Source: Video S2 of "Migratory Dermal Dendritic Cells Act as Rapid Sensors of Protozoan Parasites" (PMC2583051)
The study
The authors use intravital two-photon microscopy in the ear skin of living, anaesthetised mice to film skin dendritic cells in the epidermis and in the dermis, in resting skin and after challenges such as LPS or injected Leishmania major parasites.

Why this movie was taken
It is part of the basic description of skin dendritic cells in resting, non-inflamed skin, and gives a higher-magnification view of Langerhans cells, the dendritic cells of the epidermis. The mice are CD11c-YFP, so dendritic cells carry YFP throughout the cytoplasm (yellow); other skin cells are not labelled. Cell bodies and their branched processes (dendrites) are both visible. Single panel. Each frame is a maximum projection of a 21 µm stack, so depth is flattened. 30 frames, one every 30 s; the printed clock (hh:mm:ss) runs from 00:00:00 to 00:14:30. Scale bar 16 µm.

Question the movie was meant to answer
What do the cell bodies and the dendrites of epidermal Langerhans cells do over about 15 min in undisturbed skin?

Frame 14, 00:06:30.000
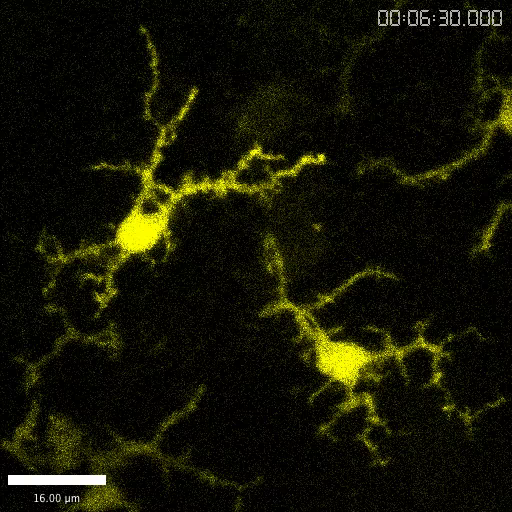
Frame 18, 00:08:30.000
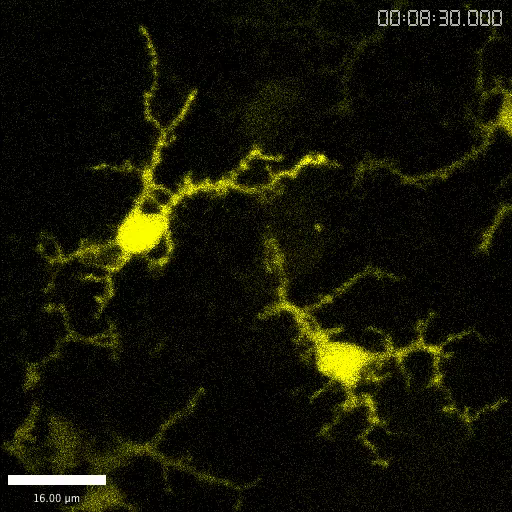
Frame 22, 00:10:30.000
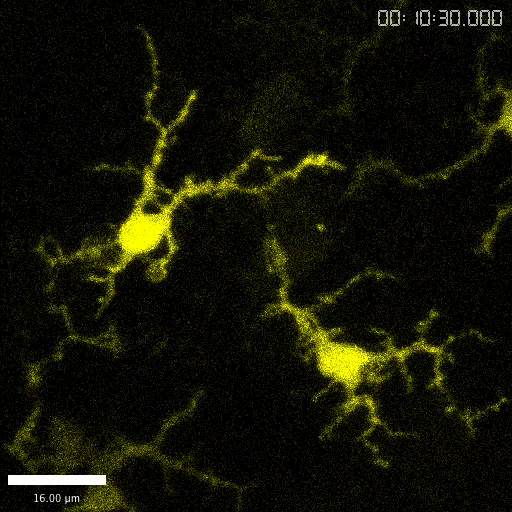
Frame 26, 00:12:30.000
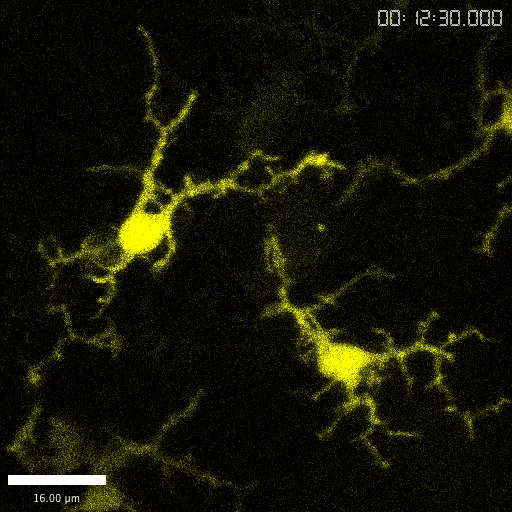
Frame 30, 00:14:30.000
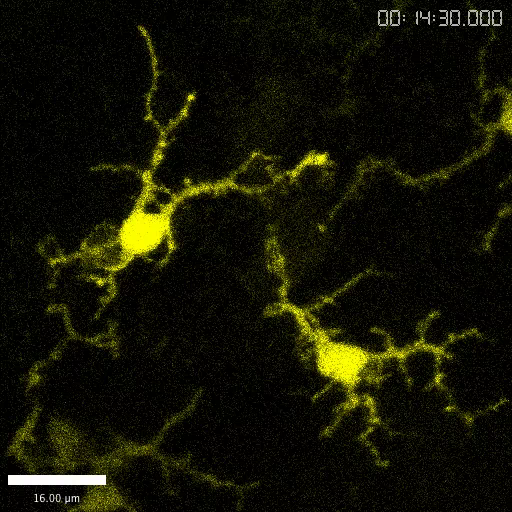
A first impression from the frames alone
A resting Langerhans cell dendrite grows about 7 µm in one direction, turns beside another cell's tip, and ends close to an isolated bright spot. Seen: the neighbour's dendrite ends in a static curved tip until about 7:30. It then bends next to the upper cell's tip and advances in steps to about 2 µm from the small bright spot by 14:30, with no lasting retraction. It is the largest change in the movie, and only one of many tips does it. Known: resting Langerhans cells are usually described as having little dendrite motility without a challenge. Inference: this could be guided growth toward debris, growth along a keratinocyte border, or a turn away from the other cell's dendrite.

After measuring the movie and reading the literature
A resting skin immune cell extends one arm
In undisturbed mouse skin, one arm of one Langerhans cell grew about 7 µm in seven minutes, passing just under 1 µm from a neighbouring cell's arm and ending about 2 µm short of a small bright spot, but this single event cannot show that either of them guided it.

The cause of this growth cannot be tested here. One dendrite, one spot and one neighbouring tip in one movie give no controls, and the depth information is flattened. What can be tested is whether the growth happened, and it did.

Langerhans cells sit almost still in resting epidermis and explore with their dendrites. After drift correction, one dendrite's tip stays 3.0-3.5 µm from a fixed bend point in frames 6-14, then advances with pauses to 10.1 µm at frame 28 and 10.7 µm at frame 29: about 7 µm in 7 minutes. Focus wanders, so I compared frames with equal shaft brightness. Signal along the later path is 9.2 in frames 1-4 and 28.7 in frames 22-24; at peak shaft brightness it is 8.0. A process drifting into view is therefore unlikely, though only the original stack could exclude it.

It is the largest gain in its time window (6.9 µm, next 2.6), but earlier windows contain changes up to 4.5 µm at faint or edge structures. An endpoint tracker found other tips mostly still (median 0.75 µm, 38 of 59 linked), but it missed the target tip, so it cannot show that this dendrite is unique.

Two details alter the first reader's story. The end was already hooked from about frame 4, when the other tip was still 3.4-5 µm away. And that other tip moved: it advanced, fell back, advanced to within 0.82 µm of the neighbour's shaft at frames 24-25, then withdrew about 2 µm while the neighbour kept growing. Its earlier withdrawal, more than 3 µm away, shows that contact is not needed.

The late dendrite points at the bright spot within 2-4°, but was 8-15° off in frames 18-21. It stops about 2 µm short; the spot does not move or brighten. The spot lies at the edge of a dim hazy cell, so a border would explain the path equally well.

Video S1 (about 15 cells) has no gain above 3.8 µm, but the detector also made focus-driven false calls on the main movie, so this is weak evidence.

The paper presents this movie as occasional dSEARCH. Figure 3B arrows the upper cell's tip; the neighbour's growth is visible but unmarked. Zebrafish Langerhans cells engulf debris with protrusions after injury, a different situation.

My reading, at about 75%, is a long extension phase of known probing, though no retraction was filmed. A response between two dendrites stands at about 6%.

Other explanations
1. Existing process drifting into the stack, about 4%. FOR: focus drifts; this shaft and another cell's branch brighten and dim together. AGAINST: the matched-brightness test, 9.2 versus 28.7 at equal shaft signal. Sideways tilt not excluded without the stack.
2. Attraction to the bright spot, about 7%. FOR: axis within 2-4° of the spot direction in frames 23-30; an earlier fit gave extrapolated misses of 0.1-0.3 µm. AGAINST: axis 8-15° off in frames 18-21 (the earlier fit's small miss for frames 20-23 disagrees and had noise in its mask); the spot was chosen after the fact and is the only bright isolated one; no contact or spot change; 1 of 1 pair, no control.
3. Path set by a cell border, about 20%, compatible with spontaneous probing. FOR: the last 1-2 µm reaches the edge of a dim hazy cell carrying the spot. AGAINST: most of the path is outside the haze; borders are unlabelled.
4. Response to the other cell's dendrite, about 6%. FOR: upper tip withdraws after the gap falls to 0.82 µm. AGAINST: the hook came first; at closest approach the upper tip faces the shaft, with the growing tip roughly 6 µm away; the neighbour keeps growing; the upper tip had already fallen back once at a gap above 3 µm.
5. Noise, bleaching or saturation: rejected; the change spans 15 frames and the segment is unsaturated.

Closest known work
Nearest: PMC2583051 (opened), the source paper: same movie, reported as dSEARCH. Left as new: only this one dendrite's measurements (length, rate, 0.82 µm near pass, stop near a spot). It cites earlier dSEARCH work as refs 4 and 8, which I did not read.
PMC12516128 (passages): zebrafish Langerhans cells have dynamic dendrites at steady state and engulf laser-made keratinocyte debris; cites Nishibu 2006, Kubo 2009 and Park 2021 for surveillance and cell spacing. Differs: zebrafish, injury; no tip-to-tip encounter in the passages.
PMC10110399 (passages): zebrafish Langerhans cells use long protrusions to engulf axon debris. Differs: real debris and engulfment; here an unknown spot and no contact.
PMC12154774 (passages): near-equal Langerhans cell spacing in non-inflamed mouse skin; no single-dendrite growth there.
PMC9555864 (passages): human Langerhans dendrites under antibody or TLR stimulation; different question.
A search for Langerhans dendrite repulsion returned mainly neuronal work. PMC11656469 was not in the collection; Park 2021 was not found.

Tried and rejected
Early axis fit (frames 16-19, 96°) discarded: noise blob in the mask; refitted on the connected component. Frame-30 tip from the mask discarded. Video S1 maps gave a 7.1 µm 'loss' and then a 3.0 µm 'gain' at the same thin dendrite, probably threshold flicker. Endpoint tracker not used as evidence of absence: it linked 38 of 59 endpoints and missed the target. Focus drift as the cause of growth: tested and judged insufficient. No p-value for pointing at the spot, since the target was picked after seeing the path.

